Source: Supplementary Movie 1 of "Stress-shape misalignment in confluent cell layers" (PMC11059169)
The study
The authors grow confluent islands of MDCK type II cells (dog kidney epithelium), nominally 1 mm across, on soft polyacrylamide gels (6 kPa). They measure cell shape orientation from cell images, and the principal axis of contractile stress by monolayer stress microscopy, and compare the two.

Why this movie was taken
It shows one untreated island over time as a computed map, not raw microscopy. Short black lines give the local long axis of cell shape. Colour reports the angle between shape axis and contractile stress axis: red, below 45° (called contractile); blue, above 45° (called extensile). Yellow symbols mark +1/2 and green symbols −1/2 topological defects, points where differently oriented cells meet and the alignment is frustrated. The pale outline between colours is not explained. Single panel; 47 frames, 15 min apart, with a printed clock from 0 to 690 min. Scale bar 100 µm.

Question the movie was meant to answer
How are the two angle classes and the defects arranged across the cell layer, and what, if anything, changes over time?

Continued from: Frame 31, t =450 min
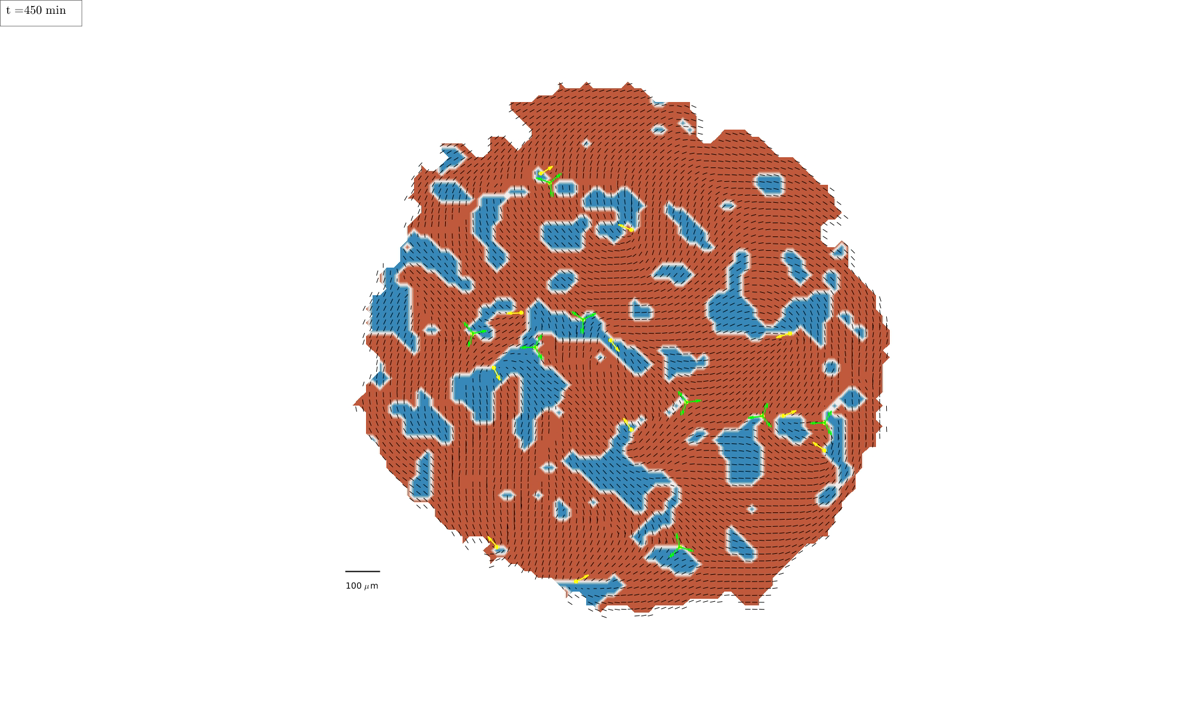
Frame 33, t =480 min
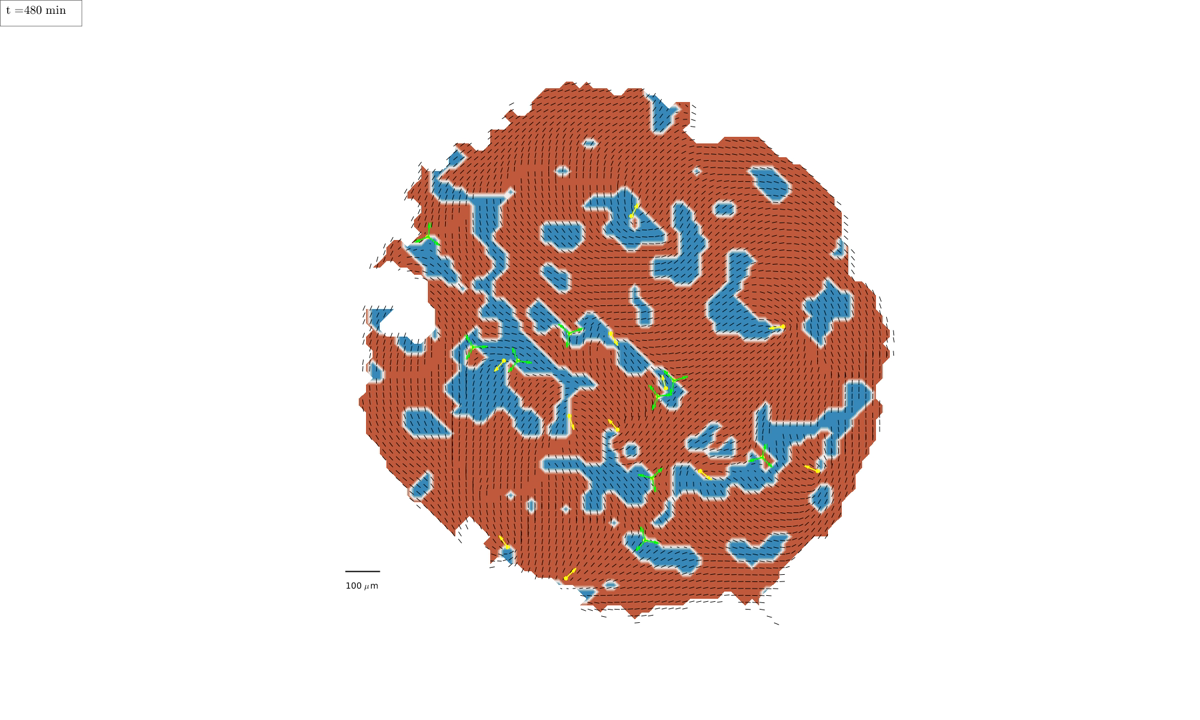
The epithelium now gathers mismatch into two connected belts. On the left, the upper-left arm first hooks onto a margin patch at 465 min, then lets go and reaches the seam domain by 480 min, while a thin contractile-class corridor cuts that domain from the central band. On the lower right, separate patches fuse by 480 min into a belt about 650 µm long, probably as stress axes rotate together across mechanically coupled cells.

Here frustration came before the belt: the lower-right chain, flanked by an extra ±1/2 pair at 465 min, has largely thinned out by the time the patches beside it fuse. Likewise, the −1/2 left with only specks beside it is enclosed again by an extensile patch, next to a new ±1/2 pair. Defect sites may thus be places where mismatch readily returns, although it also arises without them.

The seam drops to one ±1/2 pair, then regains a second, so weak order remains an alternative to true annihilation. The left-margin patch is largely lost to a notch roughly 200 µm deep, too fast for crawling and probably missing data.

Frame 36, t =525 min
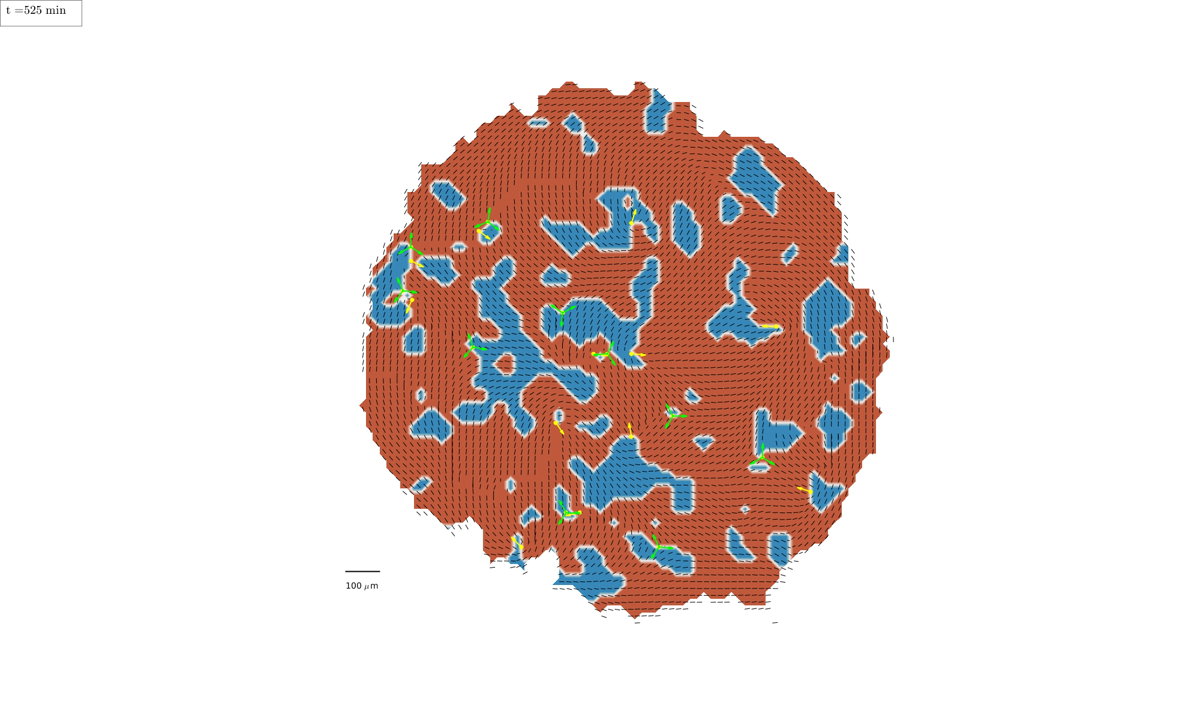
The epithelium fails to hold the two belts of mismatch. The lower-right belt is in pieces by 495 min, so its fusion was another brief link. On the left, the seam domain first joins the central band by 495 min; then the upper-left arm dissolves, and by 525 min a contractile-class corridor parts seam from centre. Both cores survive, which fits bridge cells near 45° switching as tension rotates.

An alternating four-defect cluster appears at that bridge at 510 min, just before the cut, leaving one −1/2 beside the central domain. Local shape probably reorganises there too, not stress alone. At the central band's former lower end, two −1/2s and a +1/2 give way to one −1/2, as annihilation of one pair would leave. It and the +1/2 below the seam persist while their extensile patches shrink to specks.

The left notch is mapped again at 525 min as a largely extensile patch with two close ±1/2 pairs, again suggesting missing data; those edge defects deserve caution.

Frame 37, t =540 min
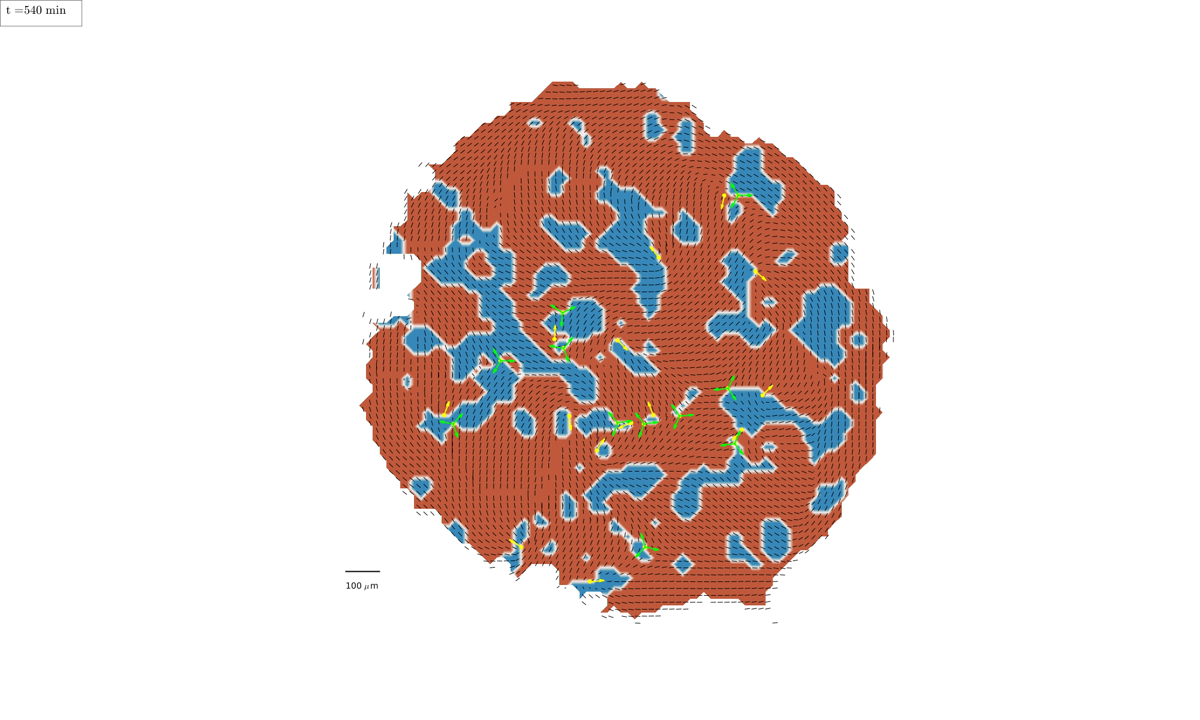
The epithelium spreads mismatch around its centre rather than within it: the extensile share rises from about 24% to 28% in the broad ring outside the central 250 µm radius, while the centre itself barely changes. The seam domain grows up into the upper-left flank and down toward the left margin, while the central domain loses its bridge and side arm, leaving a core about 120 µm wide. The upper patch lengthens downward to about 400 µm, and on the lower right a new belt about 390 µm long forms, with a second strip reaching from beside it toward the lower patch but still parted from it by a thin contractile-class gap. A recurring belt suggests that cells there keep returning close to 45°, probably as tension rotates across coupled neighbours.

Below the centre, the lower patch loses its upper part as the two lasting defects nearby become part of an alternating row, each touching at least a small extensile patch. Both signs are added, as pair creation or weak order would give. The core's −1/2 holds its place.

The upper-left ±1/2 pair vanishes just as mismatch expands there, so mismatch again spreads without defects. The left notch returns and removes both edge pairs, so their loss is not evidence of annihilation.

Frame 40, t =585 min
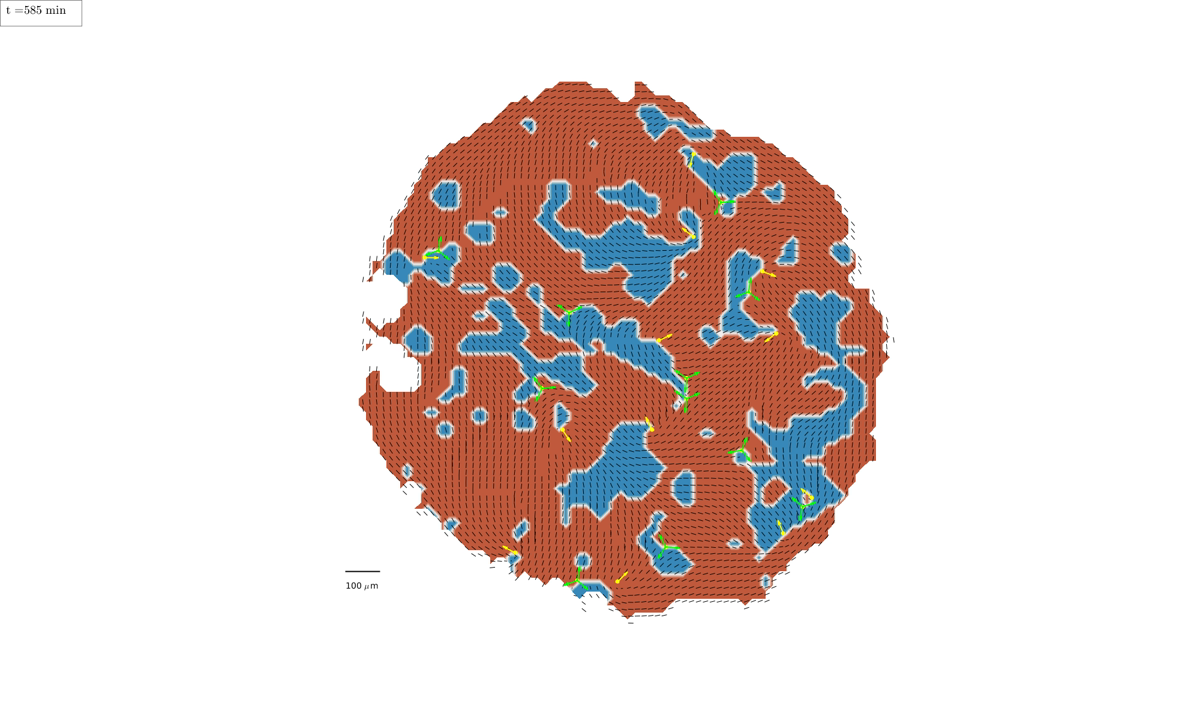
The epithelium briefly gathers much of its mismatch into large networks, then divides it again. By 570 min the seam and rebuilt central band join, while the upper patch connects around contractile-class pockets to the upper-right margin and right arm; each network spans nearly 900 µm. Both networks are cut by 585 min, again consistent with bridge cells near 45° switching as tension rotates. The left-flank growth fragments too, so the spread there was brief.

Mismatch builds up more steadily below the centre, where a bar thickens into a compact domain by 570 min and keeps its bulk. The defect row above it collapses, leaving two +1/2s, one at the domain's upper edge. At the right margin, an upper defect cluster at 570 min is gone by 585 min, when extensile patches fuse into a belt almost 800 µm long, while a group lower in the belt remains.

The core's −1/2 still holds its place. At the seam, one −1/2 becomes two plus a +1/2, then one again, as creation and annihilation of a pair would give, though weak order remains possible.

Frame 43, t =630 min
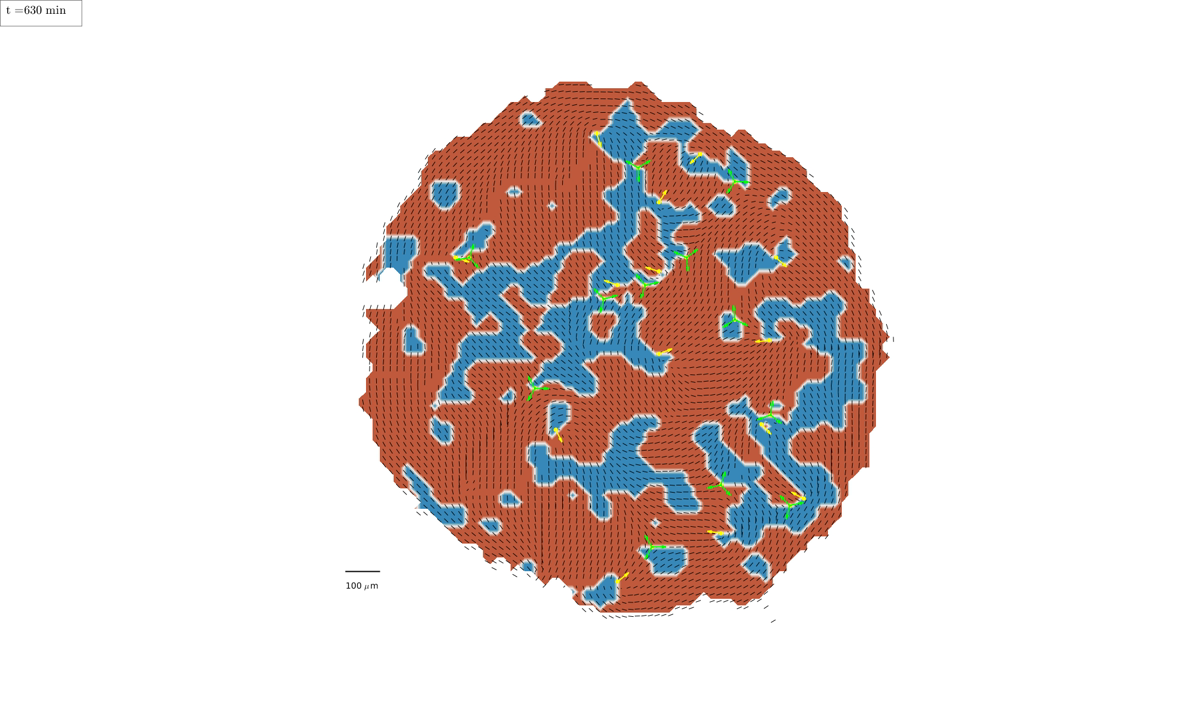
The epithelium rebuilds its central mismatch as a network. The upper patch rejoins the central domain by 600 min, then links to the left seam around contractile-class pockets by 615 min; by 630 min the network reaches nearly to the top margin, while a narrow contractile-class corridor largely cuts off the centre. Groups of coupled cells near 45° probably switch together as tension rotates.

The core's −1/2 no longer holds its place: by 615 min the nearest −1/2s lie roughly 100 µm away, too far for crawling, so cells there probably reoriented. An alternating five-defect row then lines the new corridor, perhaps another seam in shape order. In contrast, the seam's −1/2 and the +1/2 below it stay put as their patches change.

Above the lower domain, a ±1/2 pair closes to about 120 µm along an extensile strip at 615 min; defects and strip are gone by 630 min, as annihilation would give. The domain keeps its bulk but branches. The right-margin belt thins, partly breaks, then re-forms.

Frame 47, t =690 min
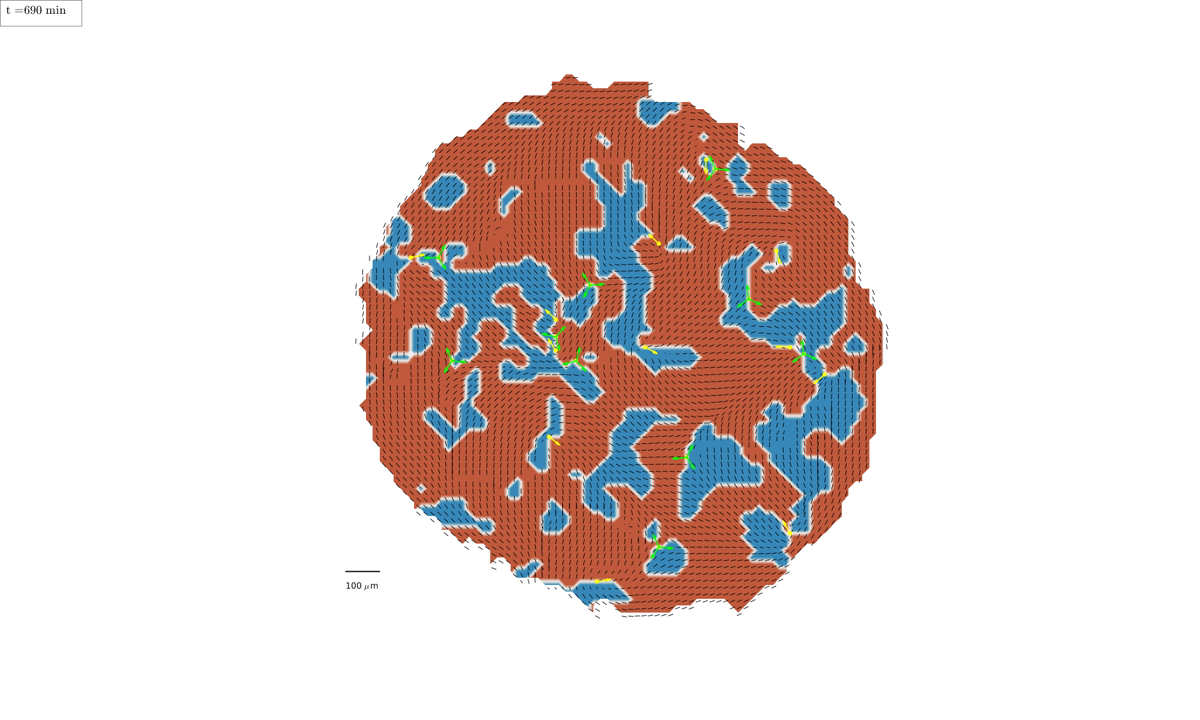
The epithelium splits its central mismatch network while cores on both sides survive. The upper arm loses its link to the top by 645 min, and by 660 min a contractile-class corridor also separates it from the left seam. The arm then stays a tall domain, more than 500 µm long, and the seam breaks into irregular strips. The right-margin belt fragments by 660 min and largely re-forms by 690 min, again consistent with coupled cells near 45° switching together.

The seam's long-lived −1/2 is lost between 660 and 675 min; the nearest replacements lie about 200 µm away or a little more, so cells there probably reoriented. The +1/2 below it stays. On the upper-left flank, an alternating defect cluster grows by 660 min, then disappears by 690 min with most of its patch, as annihilation or weak order would give.

Across the movie, contractile-class cells remain the majority. The extensile share falls from about 23% to 17–18% near 255 and 405–435 min, then recovers to about 25%, so it ends close to where it began; much of the late rise lies on the lower right. Defects practically always lie on or beside an extensile patch, yet many patches hold none; neither is shown to drive the other.

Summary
This MDCK epithelium balances actomyosin pulling through cadherin junctions and substrate adhesions. Throughout 0–690 min, about three quarters or more of the layer keeps cells' long axes within 45° of the main contractile stress axis. A mismatched minority forms domains tens to hundreds of micrometres wide, so the larger ones probably span many cells. Its share falls from about 23% to 17–18% near 255 and 405–435 min, then recovers to about 25%. Domain links change within 15–30 min: the central domain joins the lower left at 90 min and again at 180 min, breaks away by 195 min, connects to other neighbours around 315–390 min, is cut off at 525 min, and splits from the left seam again by 660 min. About 28% of mismatched sites leave that class in each 15 min interval, while the shape axis typically turns only a few degrees. Where class switches, shape turns by less than 10° in about 63% of cases and by more than 30° in about 14%. Most switches therefore probably come from stress rotating, or hovering, around 45°, with cells reorienting at a minority of sites. Long-range shape order fades slowly over hours, and the island outline largely persists. A few defects hold their place for hours, but only about a third are found again within 40 µm after 15 min.

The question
The movie answers this for arrangement and partly for change. A contractile-class majority surrounds scattered, shifting extensile domains, which occupy about 30% of the interior but only about 11% of the outermost 50 µm. Defects of both signs, usually nearest to one of opposite sign, are tightly tied to extensile patches: about 99% lie within 40 µm of one, against about 62% expected by chance. The tie runs one way, since about a third of the larger domains have no defect nearby; the compact lower-right patch at 225 min is one. Part of it is geometry: shape turns through 180° around a ±1/2 defect, so unless stress turns too, some cells must exceed 45°. Mismatch shows no steady net gain, but dips mid-movie and rises again after about 540 min, when defects also become more numerous. One island, without plotted stress axes or angle values, cannot show whether defects cause mismatch or the reverse.

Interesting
1. Mismatch returns to similar regions for a few hours after its links break, but the memory is finite: consecutive three-hour maps resemble each other, while the first and last do not beyond the shared edge-to-interior gradient. Slowly changing shape patterns or adhesion could bias these sites. The limited memory is fairly certain; its cause is not. Test by tracking cells and imaging myosin, then perturbing it locally with optogenetic RhoA.

2. Cells along much of the margin lie parallel to the edge (about 69% within 30° in the outer 50 µm, against 33% for random axes) and are mostly contractile-class, so tension there probably runs roughly along the edge, as a supracellular actin cable could produce. Confidence is moderate at best: monolayer stress microscopy sets stress to zero at a free edge (PMC3585344), which can itself favour this axis. Test with actin imaging, laser cuts at the margin and different boundary assumptions.

3. Defects recur along the left seam, where steep cells meet tilted ones; one spot at its lower end has a defect within 50 µm in 26 of 47 frames, against about 4 on average. It may be a long-lived boundary between groups with different orientations. Confidence is moderate, because smoothing can create or remove weak defects, and a few other spots recur almost as often. Test by segmenting the cells, varying the smoothing, and comparing neighbour exchange and junction tension across the seam.

